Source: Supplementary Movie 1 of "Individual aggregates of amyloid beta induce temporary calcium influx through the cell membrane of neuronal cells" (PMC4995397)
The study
The authors use a nanopipette, held over a single cell by scanning ion conductance microscopy, to deliver known small amounts of synthetic amyloid beta 42 oligomers to primary astrocytes or neurons, and follow calcium inside the cell.

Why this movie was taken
It is an example of the astrocyte dosing experiments. Rat astrocytes from a mixed glial culture are loaded with Fluo-4, a dye that is brighter when calcium is higher; the image is grey-scale epifluorescence (488 nm excitation, EMCCD camera). In these experiments the pipette sits about 300 nm above the cell and doses about 1 square micrometre, with delivery started by pressure after imaging begins. The methods list an mGlu5 blocker (MPEP) in the bath. The matching figure uses an average surface concentration of 500 pM oligomers; the movie's own dose is not stated. Recordings in this series lasted 10 min, one image every 0.4 to 1 s; this file has no clock or scale bar, and about half its frames are repeats.

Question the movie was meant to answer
Does calcium in the astrocyte change during local oligomer dosing, and if so, when and where?

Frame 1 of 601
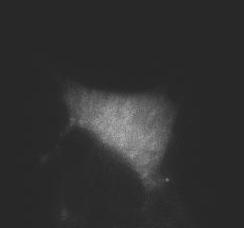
The astrocyte appears to be at rest, holding cytosolic calcium low, probably near 100 nM as in other cultured astrocytes, while SERCA pumps load its endoplasmic reticulum and plasma membrane pumps and exchangers expel the rest. Fluo-4 is moderately and smoothly bright through the flat, angular cell body, with no hot spot or wave front. The brighter middle and dimmer corners probably reflect cell thickness, since a single-wavelength dye reports amount as well as calcium. Thin processes leave the corners, and other cells nearby are barely visible, so this is essentially a single-cell record.

Astrocytes do not signal with action potentials; they use calcium. Typically, Gq-coupled receptors generate IP3, which opens IP3 receptors on the ER, and released calcium promotes further release, so a local event can become a cell-wide wave or oscillation. Calcium can also enter through membrane channels, or through pores or leaks, which oligomers have been proposed to create. MPEP, if present here, removes the mGlu5 route into the IP3 pathway.

The pipette will place oligomers on about one square micrometre of membrane, testing whether so small a contact disturbs calcium locally or throughout the cell. Neither the pipette nor its target is visible, and one frame cannot establish that the baseline is stable.

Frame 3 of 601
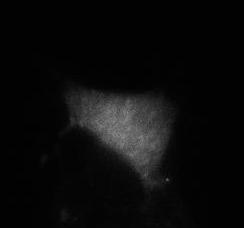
The astrocyte has probably not changed its calcium: it still looks at rest. Fluo-4 seems dimmer across the whole cell, but the cell-free surroundings darkened by a similar amount, so the cell's signal above background is about the same. That points to a shift in stray light or image offset rather than to calcium leaving the cytosol.

The biology agrees. With half the frames being repeats, only one or two recorded images probably separate these views, roughly a second or less. Pumps and exchangers usually take several seconds to bring astrocyte calcium down, and they could not darken the space outside the cell. The brighter middle and dimmer corners persist, and no part of the cell brightens as a local entry site or a starting wave would. The first frame is therefore a poor baseline, and later rises are better judged against frames from here on. Nothing shows whether dosing has begun.

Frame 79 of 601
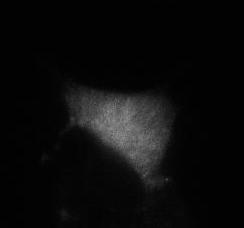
The astrocyte starts a slow calcium rise in this interval, so entry or ER leak has probably begun to exceed pumping slightly. Fluo-4 over the whole body is about 2% above its starting level by frame 51 and 4% by frame 79, too small to see between neighbouring views but well above the flicker of a few tenths of a percent. The climb steepens near frame 45 (about 10 to 22 s at the stated rates, or 45 s if the file spans 10 min), which is the best estimate of onset.

The rounded middle leads: it is up about 7% by the end, against 1 to 3% elsewhere in the body. That could be an early local rise or a region where the dye responds more strongly; drift of less than a pixel may add a little to the difference.

No wave, spike or oscillation accompanies it. Cultured astrocytes often fire spontaneous transients that rise within seconds, and this change does not look like one. Oligomers forming a small leak are one possible cause, but the start of delivery is not marked, so timing cannot tie the two together.

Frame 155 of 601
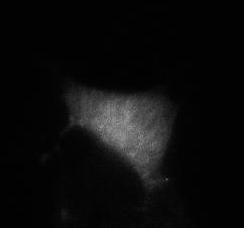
The astrocyte's calcium keeps rising slowly, as expected if a small sustained entry or leak is outpacing the pumps. Whole-body Fluo-4 goes from about 4% to 10% above its starting level in a nearly straight climb, with no front crossing the cell and no transient.

The gain is uneven. A rounded central region, toward the concave edge, reaches about 15%, while the cytoplasm around it and in the corners reaches 5 to 8%. Its even, disc-like shape suggests the nucleus rather than a calcium source under the pipette, which should fade gradually away from a point. In HeLa cells nuclear calcium follows cytosolic calcium closely (PMC8467696), so the nucleus may simply report the cell-wide rise more cleanly: cytoplasm also holds organelles, where trapped dye would add a signal that changes little.

About 77 recorded images have passed, at least 30 to 80 s at the stated rates. IP3-driven release usually rises within seconds and then falls or oscillates, so this steady ramp argues against a full regenerative release. A low-level contribution from the stores remains possible, and the movie does not show whether dosing caused the rise.

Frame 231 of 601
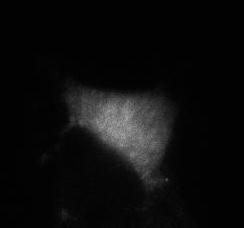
The astrocyte has not reached a new balance: calcium is still climbing, so entry or leak continues to exceed pumping. Whole-body Fluo-4 moves from about 10% to 17% above its starting level at a slightly faster rate than before, and the probable nuclear region reaches about 23% while the cytoplasm reaches 10 to 15%.

The lack of a plateau is informative. A fixed small leak would normally raise calcium only until the pumps, which speed up as calcium rises, matched it. A ramp this long suggests that the leak itself is growing, as it might if oligomers accumulate in the membrane, or that extrusion is slowly weakening. Neither can be seen directly.

No front or local flash appears, so the rise is not being carried by repeated ER release events large enough to detect. About 115 recorded images have passed, at least 45 to 115 s at the stated rates. Continued loading or activation of the dye could also give a slow ramp, and this movie has no second dye to test it.

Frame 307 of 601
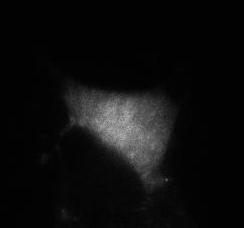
The astrocyte's calcium rise continues without a pause and is now substantial: about halfway through the file, whole-body Fluo-4 is about 25% above its starting level, up from 17%. The probable nuclear region stands near 32% and the cytoplasm at 16 to 20%. All parts of the body climb together, which fits calcium spreading through the cytosol and into the nucleus faster than it accumulates.

The cell's outline and thin process hold their shape and the dye is retained. A gross membrane tear would be expected to flood the cytosol within seconds and let Fluo-4 escape, so a graded, limited permeability fits better. The cell-free surroundings stay dark, and a bright speck beside one process does not brighten, so brighter illumination alone is unlikely to explain the cell's gain.

About 153 recorded images have passed, at least 60 to 150 s at the stated rates. The rise is clear, but its source, external calcium or the ER, is not shown.

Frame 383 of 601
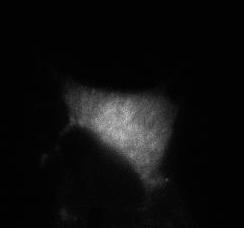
The astrocyte is still gaining calcium, and slightly faster than at first. Whole-body Fluo-4 goes from about 25% to 33% above its starting level, at roughly 10% per hundred frames against about 8% early in the rise. The probable nuclear region reaches about 42% and the cytoplasm 22 to 28%, with no front and no oscillation.

The scale is modest. Fluo-4 binds calcium with a Kd near 350 nM in vitro, so if rest was about 100 nM, a 33% gain corresponds to roughly 145 nM. That is far below the several hundred nanomolar or more that ER release often produces, and could be too low to make IP3 receptors regenerative without added IP3, which may explain the absence of a wave.

The slight acceleration argues against the pumps catching up in this period. About 191 recorded images have passed, at least 75 to 190 s at the stated rates. An increasing number of leak sites would fit, but delivery cannot be seen.

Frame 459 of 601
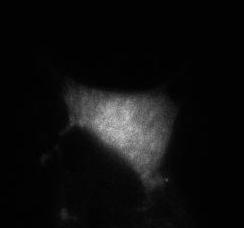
The astrocyte's calcium continues its straight climb, with entry or leak still ahead of the pumps. Whole-body Fluo-4 rises from about 33% to 41% above its starting level; the probable nuclear region is near 52% and the cytoplasm 29 to 35%. The rate is unchanged from the last interval, and no spike, oscillation or front interrupts it.

This favours a sustained shift in the balance between entry and removal over IP3-driven release, which usually gives a faster transient or oscillation. The steady outline and retained dye still argue against gross membrane damage.

The very dim neighbouring cells also look brighter than at the start, and a small bright patch in one of them brightens quickly in the second half of the interval. That patch might be a local calcium event in the neighbour, but its signal is weak. Some light scattered from this astrocyte, or a slow change common to the field, could contribute, so the rise may not belong to the dosed cell alone.

About 229 recorded images have passed, at least 90 to 230 s at the stated rates, or over 7 min if the file spans 10 min.

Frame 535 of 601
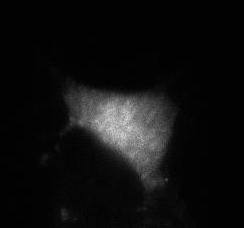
The astrocyte is still accumulating calcium and shows no sign of recovering control. Whole-body Fluo-4 goes from about 41% to 49% above its starting level, the probable nuclear region reaches about 61% and the cytoplasm 35 to 43%. The middle remains the brightest part and pulls further ahead, but it does so as a stable disc, without a front spreading from it.

A large store release would usually give a fast peak, perhaps followed by store-operated entry and a raised plateau; neither shape is seen. If MPEP is present, the mGlu5 route is blocked, which makes that receptor an unlikely driver. Purinergic receptors could still feed the IP3 pathway, but transients would be the more typical result. A slow leak through the plasma membrane fits the ramp best, though the movie cannot show the leak.

About 267 recorded images have passed, or nearly 9 min if the file spans 10 min. The dye is still far from saturation if calcium is below its Kd, so the near-constant slope probably reflects a steady rise in calcium.

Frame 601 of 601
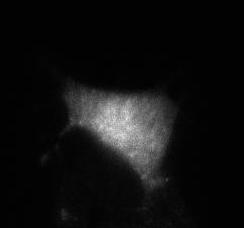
The astrocyte ends the recording with calcium still rising and no plateau. Whole-body Fluo-4 finishes about 55% above its starting level, against 49% at the start of this interval; the probable nuclear region is near 67% and the cytoplasm 40 to 49%. With a resting level of 100 nM and a Kd near 350 nM, that corresponds to roughly 185 nM, though neither value was measured here. Bleaching would have lowered the signal, so it cannot be the cause.

The outcome is a graded, cell-wide rise without ER waves or spikes. About 300 recorded images have passed, at least 2 to 5 min, or 10 min if the file spans a full recording. At 500 pM, if that dose applies, the 300 nm gap above one square micrometre would hold about 0.1 oligomer on average. An effect of dosing would then probably depend on oligomers reaching the membrane one after another and some persisting there, which could give a ramp like this one. The movie does not mark delivery, so it shows the rise but not that oligomers caused it.

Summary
The astrocyte normally holds cytosolic calcium low by matching entry and ER leak with pumping; oligomers could upset this through a membrane leak or by triggering ER release. Here Fluo-4 climbs slowly and almost linearly through nearly the whole recording. Above background it is about 4% over its starting level at frame 79, 10% at 155, 25% at 307 (1–2.5 min at the stated rates, or 5.1 min if the file spans 10 min), 41% at 459 and 55% at 601, with no plateau. Frame 1 looks bright only because its background is raised. The whole body takes part, but a round central region, probably the nucleus, starts first and gains most (about 67%, against 40–49% elsewhere). The outline holds, the dye is retained, and there is no wave, oscillation or sharp transient. If rest was 100 nM, the end level is roughly 185 nM. This suggests sustained entry slightly outpacing the pumps rather than regenerative release.

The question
Yes for a change, partly for its cause. Calcium probably rises; the rise steepens near frame 45 (about 10–22 s, or 45 s if the file spans 10 min), then continues to the end. It is cell-wide, strongest over the probable nucleus, with no point of origin that would mark the pipette. The movie cannot tie it to dosing: delivery is unmarked, the pipette is unseen and there is no undosed control. In brain slices, local oligomer puffs raised astrocyte calcium from about 70–80 to 140–150 nM, while puffs of plain solution did not (PMC5766740), so a dosing effect of this size is plausible. Brighter illumination alone is unlikely, because a bright speck beside the cell did not brighten and the gain differs within the cell. Dim neighbouring cells did brighten by about a third, so scattered light, a field-wide change or a response in neighbours may contribute. Continuing dye activation, focus or cell-volume change also remain possible.

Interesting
First, the rise neither levels off nor breaks into waves. Pumps speed up as calcium rises, so a fixed leak should settle; a lasting ramp suggests a growing leak, such as accumulating oligomers, or weakening extrusion. Sure of the ramp, unsure of the cause. Test it by stopping delivery midway, and by removing external calcium or emptying stores with thapsigargin while dosing.

Second, the probable nucleus leads and gains most. In HeLa cells nuclear calcium mirrors the cytosol (PMC8467696), so the extra gain may come from unresponsive dye in cytoplasmic organelles diluting the rest, or from dye behaving differently in the nucleus; release around the nucleus is another option. Low certainty, since no nuclear stain is present. Test it with a nuclear stain and separate nuclear and cytosolic calcium sensors.

Third, no spontaneous transient appears in the astrocyte, though cultured astrocytes often show them. MPEP, dye buffering or few contacts with neighbours might quiet the cell. Moderately sure that no large event was missed; unsure why. Test it by recording undosed cells with and without MPEP, then adding ATP to confirm that stores can release.

